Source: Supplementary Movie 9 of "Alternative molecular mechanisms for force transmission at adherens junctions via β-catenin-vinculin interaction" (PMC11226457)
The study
The authors ask how the junction proteins α-catenin, β-catenin and vinculin connect cadherin adhesions to the actin cytoskeleton. They use modelling, super-resolution imaging, laser ablation and migration assays in MDCK (dog kidney epithelial) cells.

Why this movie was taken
It is the control condition of a wound-model migration assay, wild-type MDCK cells transfected with vinculin-GFP, to be compared with α-catenin knockdown cells. Cells were grown to confluence around a PDMS block on fibronectin; removing the block left free space (no cells were cut). Left panel: transmitted-light (phase contrast) image. Right panel: the same image overlaid with particle image velocimetry (PIV) arrows, whose direction and length give local movement; length and rainbow colour both mark differences in speed (no colour key given). GFP is not shown. Frames are 10 min apart by the movie caption, and the printed clock runs from 00:00 to 15:40 h. The length of the scale bar is not stated.

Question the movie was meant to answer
How do cells in a control epithelial sheet move once free space is available beside them, in what direction, how fast, and how does their movement relate to that of their neighbours?

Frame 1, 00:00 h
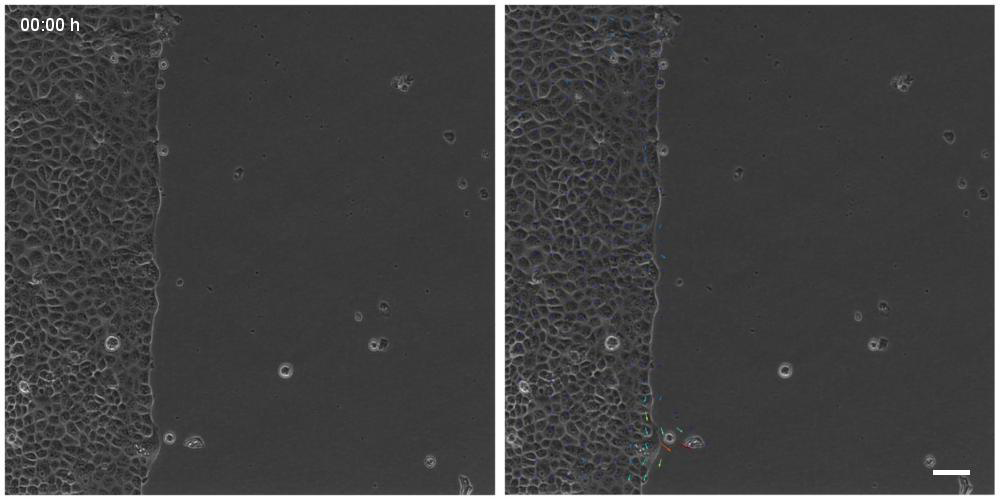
The system is an epithelial sheet of MDCK kidney cells that has just gained a free edge. Each cell grips the fibronectin through integrin adhesions and its neighbours through E-cadherin junctions, where β-catenin and α-catenin link cadherin to actin, and vinculin is known to reinforce that link under tension. In such sheets, cells facing open space typically extend lamellipodia and pull, while cells behind them also crawl; junctions pass the forces between them, so movement can become coordinated over many cells. This control asks how far that coordination reaches and how fast the sheet advances while α-catenin is present. Because the block was lifted rather than cells cut, free space, more than injury, should be the main trigger.

For now the sheet is still confluent and nearly static. Its cells are small, tightly packed and polygonal, and the margin is almost straight, with only shallow bulges and a thin, flat rim in places that may be early lamellipodia. PIV vectors are minute through most of the sheet, so no shared outward flow exists yet. The exception is a stretch of margin beside two loose cells, where longer vectors run mainly along or obliquely out from the edge; this may be local cell movement, or displacement of those loosely attached cells distorting the PIV.

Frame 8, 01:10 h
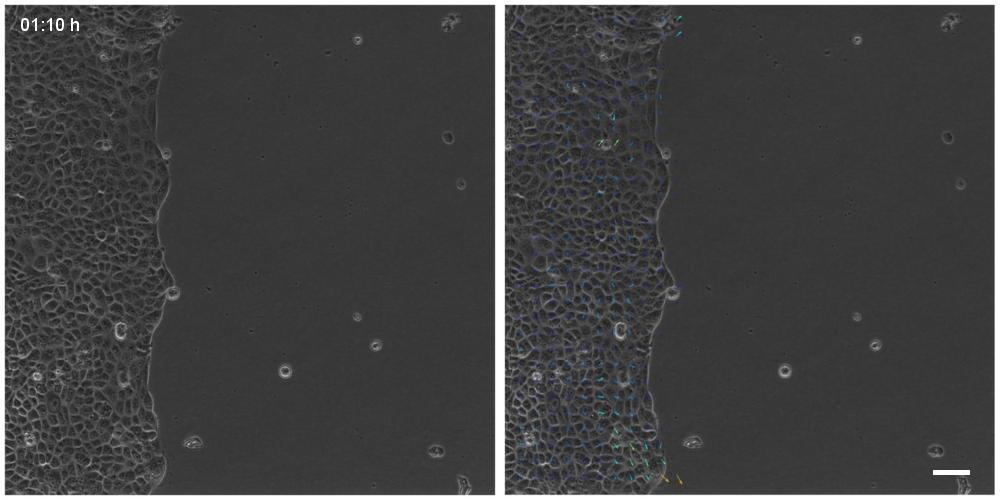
The sheet is beginning to advance, but only in patches. Its almost straight margin has become scalloped: a few groups of edge cells bulge forward by roughly one cell width, while the stretches between them have barely moved. The lowest bulge is headed by one unusually large, granular cell, already on the margin at 00:00 and now pushing out a broad, thin rim; it is probably an early leader cell whose lamellipodium grips fibronectin. The middle bulge carries a rounded body instead. It appeared there at 00:20, probably settling from the medium, so the long vectors along that edge then report its arrival.

Behind the lowest bulge, longer PIV vectors point obliquely outward over several cell rows, and slow outward movement has persisted there for most of the hour. This is the first sign that motion is shared between neighbours, consistent with force crossing cadherin–catenin junctions, though these cells may also be crawling for themselves. Most of the sheet remains slow, at or below about one cell width per hour.

Deeper in, a rounded cell has elongated and gained a waist. It may be dividing, but it has been round since 00:00 and remains one body, so it could also be dying.

The strong vectors I noted at 00:00 were probably distortion: they faded as one loose cell disappeared within 10 min.

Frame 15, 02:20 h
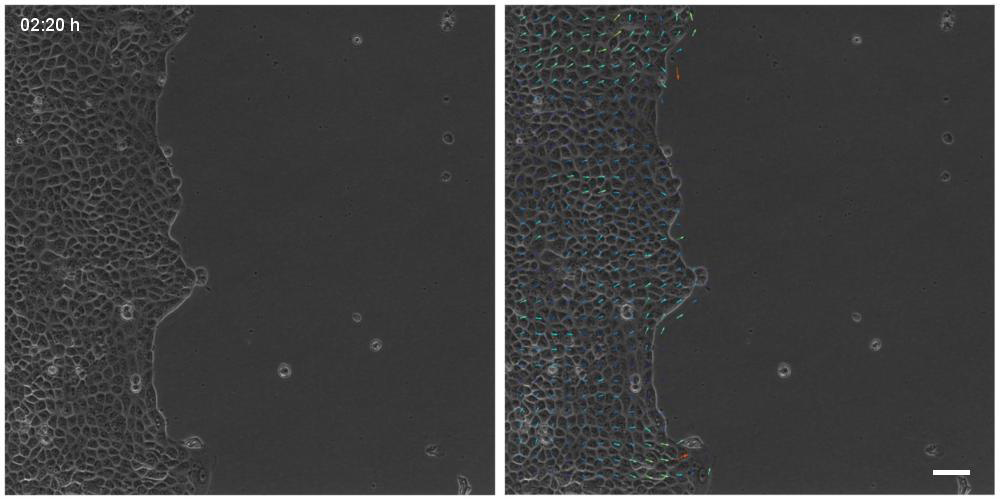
The sheet's uneven advance has sharpened into two protrusions with different fronts. In the middle, edge cells form a finger-like point whose tip moved about two cell widths in 70 min while the margin just below its base barely advanced. The rounded body that appeared at 00:20 sits on this tip. It has swollen into a disc, but a bright boundary still divides it from the sheet, so it may ride on the cells behind instead of leading them. At the lower margin, the large granular cell has spread a wide, thin fan with its nucleus visible, and smaller cells follow behind it, as expected of a leader cell.

Cells behind the middle finger stretch toward its tip, and PIV vectors beneath it slant the same way. This fits pulling through cadherin–catenin junctions, though active crawling could add to it. The smooth, concave flanks suggest a margin under tension, perhaps from a shared actin cable.

Outward motion now reaches many rows deep, strongest near the top of the sheet; even cells far from the edge move up to about one cell width per hour. The stronger arrows at 01:30 and 02:20 and weaker ones at 01:40 partly reflect small shifts of the whole field, so a pulsed sheet is not yet shown.

The waisted rounded cell has not divided; another nearby now looks pinched.

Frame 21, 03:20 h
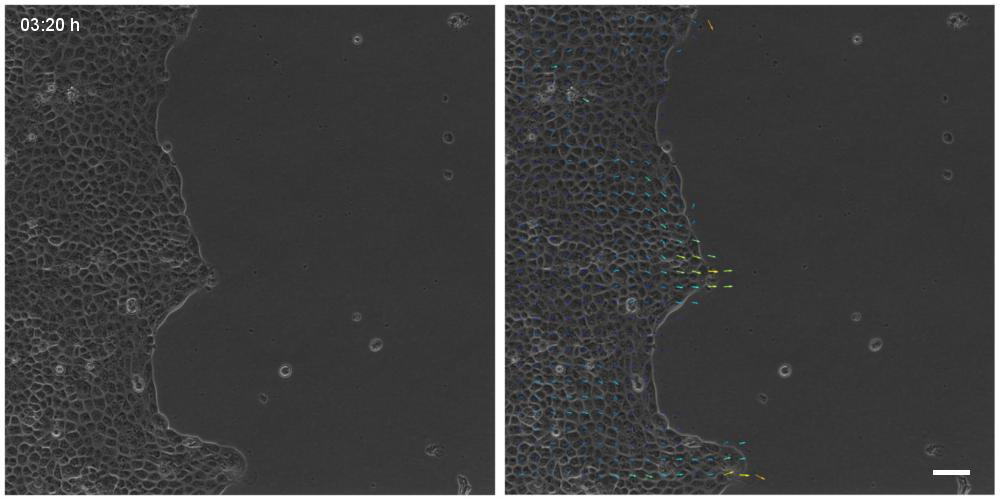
The sheet's main driving front has moved: a second, broader finger now leads at the lower margin. Its front is still the large granular cell with a wide, thin fan, probably a leader cell whose lamellipodium grips fibronectin, and it gained about three cell widths in an hour. Around 02:30 its followers also crawled up to and around a loose body stuck to the substrate, which stayed in place.

Fast outward vectors began close to this edge around 02:00 and spread through rows behind it by 02:40–03:00, while the front remained fastest. That order fits tension passing rearward through cadherin–catenin junctions, although crawling into freed space could look similar.

The first finger behaved differently. It stalled until about 03:00, then moved outward with several rows behind it while the body on its tip turned ragged instead of spreading. The sheet's own cells, more than that body, therefore seem to supply the motion. Between the fingers, the margin stayed smooth, concave and almost stationary. Flow near the top died away, so coordination remains regional.

The pinched cell has not separated in an hour, making cytokinesis doubtful.

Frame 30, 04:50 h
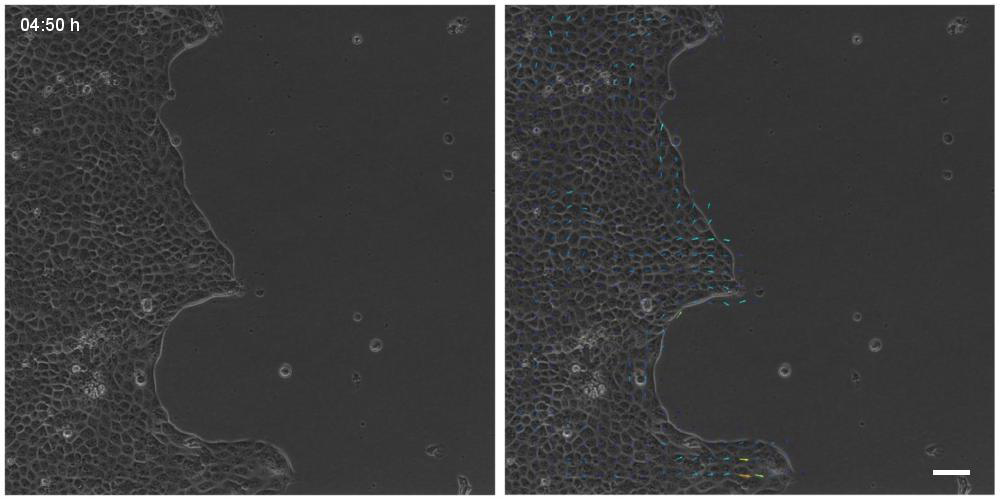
The sheet is deepening its fingers by drawing cells away from the stretch between them. The lower finger gained three to four cell widths in 90 min, fastest from 03:40 to 04:00, then slowing before a weaker renewal near 04:40. Its large granular leader and aligned followers move together, probably through repeated lamellipodial grip and junctional pulling.

The first finger advanced about two cell widths. Cells just above its tip kept pace, blunting that side, and around 04:40 several rows there moved outward together. The body on its tip has shrunk to a small remnant, so it is an unlikely driver. A third protrusion now grows at the top.

Between the two lower fingers the bay's margin has gained only about half a cell width since 00:00, which again suits a taut actin cable. Yet deep cells behind it have come outward by about three to four cell widths, and cells nearer the margin have parted, the upper ones sliding two to three cell widths toward the first finger and the lower ones toward the other. Followers are thus recruited sideways, and cells probably become more crowded behind the bay.

There, bright granular clusters have appeared since about 03:50, possibly dying cells breaking up or being extruded.

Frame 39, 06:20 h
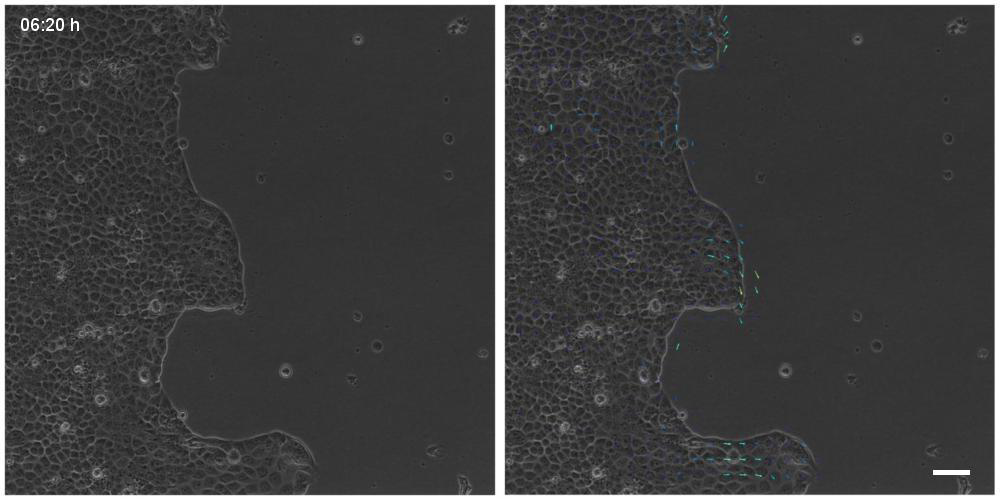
The sheet is now widening its first finger more than lengthening it, as cells on the flank catch up with the tip. The first finger's corner, with its small attached remnant, gained little outward ground and slid toward the bay, while edge cells above it advanced up to about two cell widths, making a broad, blunt front. No single tip cell tows this finger; probably many edge cells share traction on fibronectin. The lower finger, still headed by its large granular leader, gained about two cell widths, and the upper one broadened.

The fingers do not keep time with each other. Many rows of the first finger flowed outward at 05:00, then its cells were quiet from about 05:50 to 06:10, while the lower and upper fingers kept moving. The apparent pause across nearly the whole sheet at 05:50, and part of the lower finger's surge at 06:00, come from small shifts of the whole field. Junctions may synchronise cells within a finger, but not across the sheet. The longest vectors near the first finger at 05:00 and 05:40 mostly track drifting debris.

The bay's back barely moves and its edge stays smooth, still compatible with a taut actin cable.

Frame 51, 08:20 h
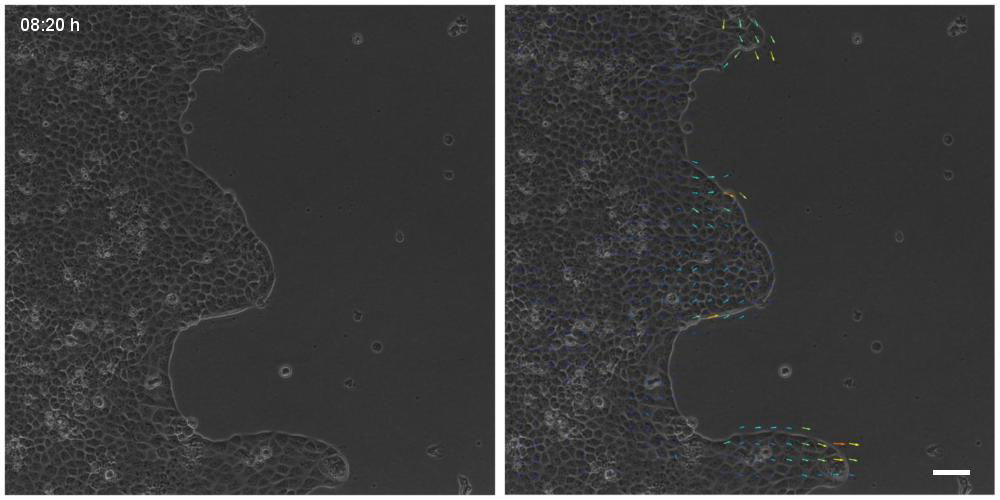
The sheet is lengthening its fingers again, with the fastest advance passing to the upper one. That finger gained about three cell widths in two hours, mostly in a surge around 07:40–08:10 that began with several rows flowing outward together, then its tip swung toward the bare stretch below it. The first and lower fingers gained two to three each.

In the lower finger, movement was strongest in the shaft at 07:00, but by 08:20 it peaks at the tip and fades rearward. Front cells are therefore outrunning followers and extending the finger, probably loading its cadherin–catenin junctions. The wide fan has narrowed into a compact, rounded tip, yet the same large granular cell still occupies it, so a leader can keep its place after its broad lamellipodium shrinks.

All three fingers move outward around 07:00, but the longer arrows then come partly from a shift of the whole field; each was advancing before and after, so this is overlap, not a shared pulse. The bay's back creeps forward by at most a cell width, still smooth. Granular clusters multiply deeper in, perhaps dying or extruded cells; isolated long vectors there are probably PIV mismatches.

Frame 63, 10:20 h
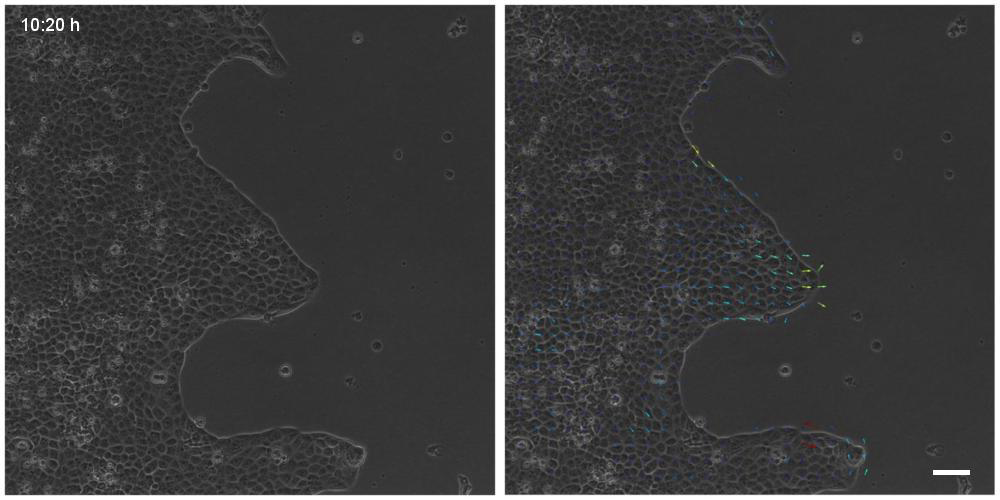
The sheet passes its fastest advance back to the first finger, which gains about three cell widths and sharpens from a blunt front into a wedge. After a quiet spell at 08:40, its cells flow outward from 09:00 to 10:20, at first mainly near the upper flank, later converging on the tip. Speed fades over many rows behind, as expected if front traction is shared through cadherin–catenin junctions, though graded crawling would look similar.

Around 09:20, several rows behind the lower bay move obliquely toward this finger, so the sideways recruitment seen earlier continues. The bay's back advances only about one cell width.

The lower finger's shaft keeps moving until 09:20, while its tip gains barely one cell width and blunts, so followers are probably catching up. Its large leader has become compact and rounded, probably because it has lost broad lamellipodial contact. The finger's isolated, opposing long vectors at 10:20 are probably mismatches.

The upper finger hooks toward the first, and the margin between them smooths into an arc, suggesting edge tension there too.

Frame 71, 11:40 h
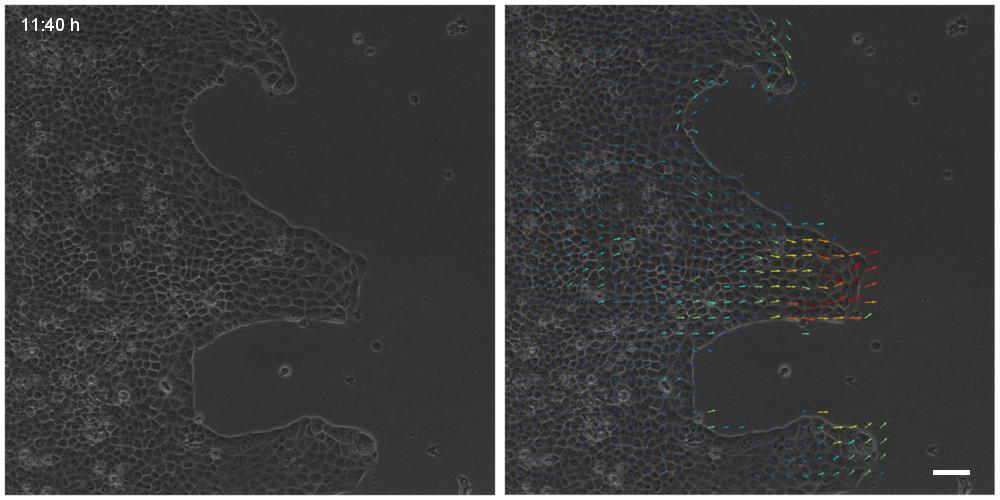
The first finger makes one of its strongest coordinated surges so far, advancing about four cell widths in 80 min as its wedge opens into a broad front. Outward motion quickens at the tip by about 10:50; the flow that seems to fill the sheet at 10:40 is partly a shift of the whole field. By 11:00 the front cells spread flatter and their vectors fan out, probably because several edge cells, rather than one leader, have formed lamellipodia gripping fibronectin. Fast motion then extends rearward: by 11:10–11:40 nearly parallel vectors run through many rows, weakening with distance, and cells in the shaft are larger and more stretched. This front-first sequence strengthens the case for tension passing through cadherin–catenin junctions, although successive crawling into freed space remains possible.

Followers above the lower bay join the flow, while the bay's back gains only about one cell width. The lower finger stays quiet until about 11:20, then moves outward; the upper one bends further toward the first. Its underside has become lumpy, weakening my suggestion of continuous edge tension there.

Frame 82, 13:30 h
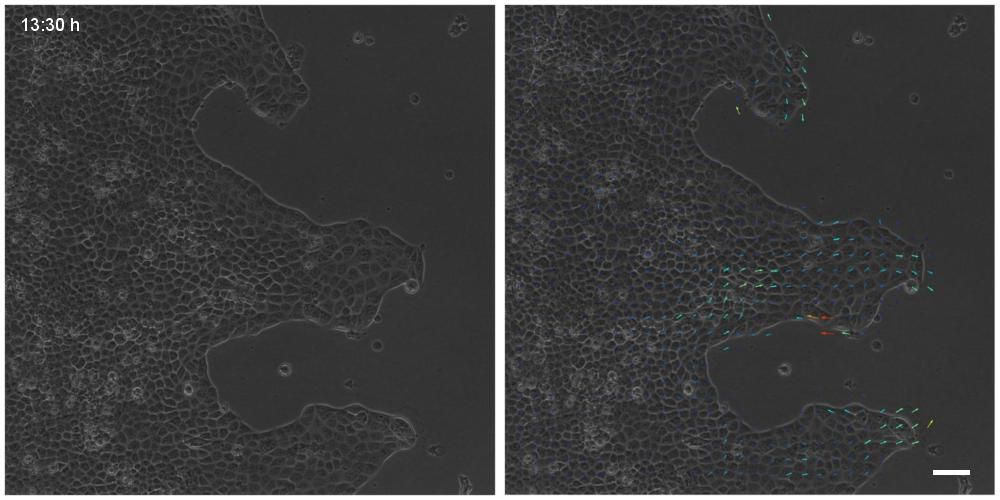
The first finger's shared surge ends, and its advance narrows to one corner. Until 12:20 nearly parallel vectors stay fast from front to shaft; by 12:40 the front slows while the shaft behind it still moves, so followers are probably catching up. From 12:50 motion picks up mainly at the upper corner, where a thin curved fan, probably a lamellipodium, leads. The tip gains about four cell widths overall, but the lower corner barely moves, leaving an oblique edge. The many-celled broad front I described at 11:40 was therefore short-lived. Front cells now look broad and polygonal, perhaps spreading as crowding eases.

Around 13:10 rows behind the lower bay again slant toward this finger, supporting sideways recruitment, while the bay's back gains about one cell width. The upper finger swings closer to the first, fastest around 12:20–12:50. The lower finger gains two to three cell widths, its tip still moving at 13:30 as the first quietens. Opposing vectors on the first finger's lower flank are probably mismatches.

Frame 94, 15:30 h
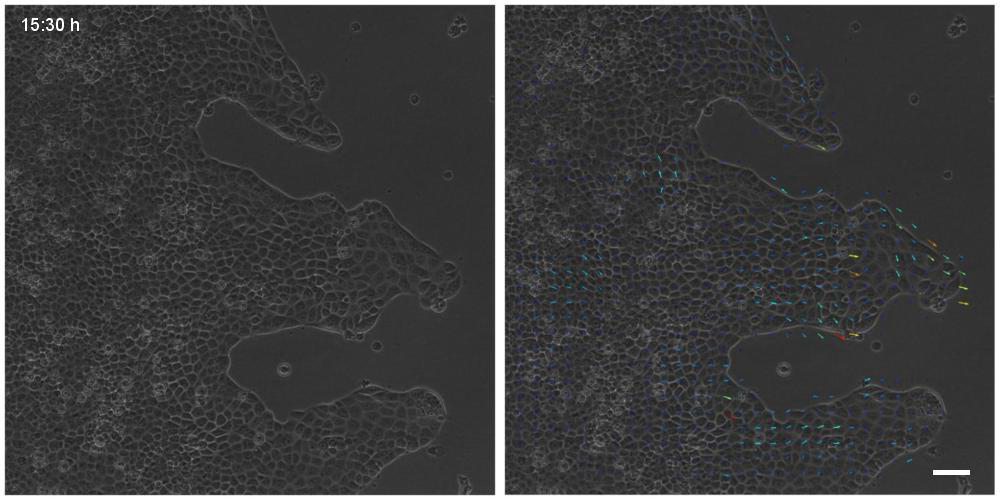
The first finger makes another front-to-rear pulse, and this time the back of the lower bay joins in. After an oblique flow behind the bay at 13:50, outward motion concentrates in the finger's head at 14:10, moves into the shaft by 14:40–14:50, then reaches the rows at its base by 15:00, where it continues at lower speed together with the bay margin. This fits tension relayed through cadherin–catenin junctions. However, a separate patch moves far behind at 14:50 with somewhat slower cells between, so deep cells may also crawl for themselves.

The bay's back gains about two cell widths, mostly after 14:30, while staying smooth; any actin cable there does not prevent advance.

The first finger's tip gains about three cell widths, but its thin fan gives way to compact, rounded cells, so that leader-like lamellipodium was temporary. The lower finger's fast motion passes from tip to shaft, and its front broadens, probably as followers catch up; the large granular cell is still at its tip. The upper finger stops hooking, narrows and extends obliquely outward, its underside smooth again.

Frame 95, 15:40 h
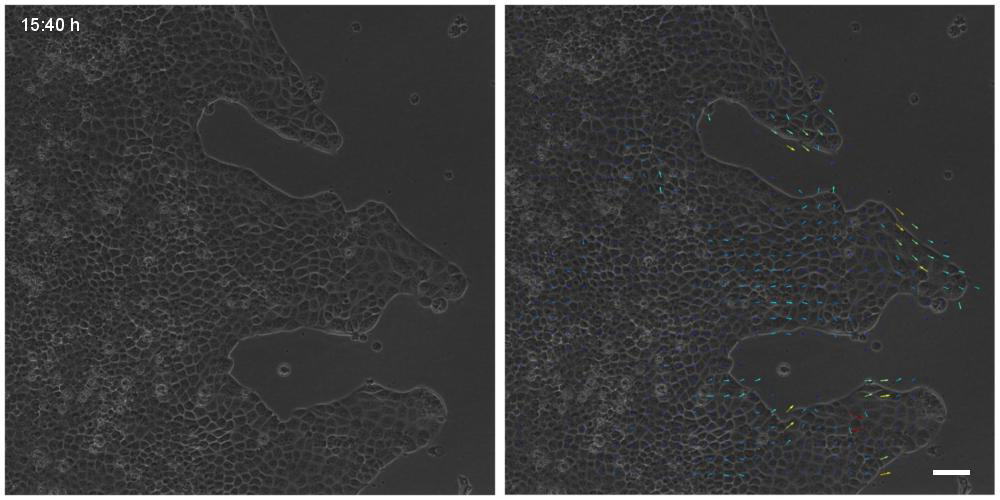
The sheet changes little in these last 10 minutes: its fingers keep extending while movement shifts between groups of cells. In the first finger, upper-flank cells speed up with nearly parallel vectors toward the tip, which gains a fraction of a cell width. Many rows in the shaft still move outward modestly, so the tail of the last pulse persists there. The lower finger's mid-shaft flow fades, leaving motion near its edges and the bay corner, and its large granular leader stays in place. Vectors strengthen along the upper finger's underside, but its outline barely moves. Opposing long vectors in the lower finger are probably mismatches.

Overall, these control cells advance unevenly: each finger surges on its own schedule, with motion shared across many rows inside it, while deep cells drift outward more slowly. Pulses that started at the front and spread rearward fit force relay through cadherin–catenin junctions, but movement alone cannot separate this from coordinated crawling; α-catenin's contribution needs the knockdown comparison.

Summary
This MDCK sheet closes free space by crawling as a connected tissue: cells probably pull on fibronectin through integrin adhesions, while cadherin–catenin junctions hold neighbours together and can pass tension between them. At 00:00 the confluent sheet was almost static, with a nearly straight margin. By 01:10 edge cells bulged forward in patches, and by 03:20 two fingers led; a third was growing at the top by 04:50. By then cells behind the stationary bay had parted toward the two lower fingers, so fingers grew by recruiting cells sideways as well as from behind. The first finger widened around 06:20, all three lengthened by 08:20, and they surged in turn, the first most strongly around 11:40. The first and lower fingers reached more than 20 cell widths out by 15:40, whereas the smooth bay between them advanced only six or seven. Within the first finger, motion reached rows roughly eight cell widths behind the front about 40 min later. One large granular cell headed the lower finger throughout, while the first finger's front kept changing. Finger cells became larger and more stretched than those deep in the sheet.

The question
The movie answers this partly. Control cells move mainly outward into free space, with oblique flow toward fingers and brief hooking of the upper finger (08:20, 11:40). Leading tips average roughly 1.5 cell widths per hour, reaching about three in the 11:40 surge; the bay is much slower, and deep cells drift at up to about one. Absolute speed cannot be given without scale-bar length or a colour key. Neighbours move in parallel over many rows, fading rearward (03:20, 11:40), but fingers do not keep time with each other; apparent sheet-wide pauses and pulses (05:50, 07:00, 10:40) come largely from small shifts of the whole field. Whether junctional force or coordinated crawling causes the rearward spread, and what α-catenin contributes, needs force measurements and the knockdown comparison. A chemical relay is another possibility: in migrating MDCK sheets, ERK activation travels in waves from leader to follower cells through EGFR (PMC8548211).

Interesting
The two main fingers are led differently. The lower keeps one large granular cell at its tip for 15 h, even after its fan shrinks; the first has a blunt front, a wedge, a fan at one corner, then compact cells, and the rounded body on its early tip was probably a settled loose cell that shrank away. Elsewhere MDCK leaders are often replaced by cells behind them (PMC8548211). I am fairly sure of the lower leader's persistence, less of its role. Tracking labelled nuclei with a Rac activity reporter, then ablating front cells, would test it.

Bay margins stay smooth and concave, yet the lower bay's back advanced about two cell widths during 13:30–15:30. A contractile actin cable may restrain it until pulling overcomes it. The shape is clear; the cable is a guess. Live F-actin and myosin imaging, with laser cuts along the margin, would show whether tension exists and limits advance.

Granular clusters multiply deep in the sheet, some of the first where cells had converged behind the stalled bay. They could be dying or extruded cells, perhaps from crowding, but light damage is possible. I am unsure. Caspase and membrane-integrity dyes, side-view imaging, and unilluminated or less dense controls would separate these.

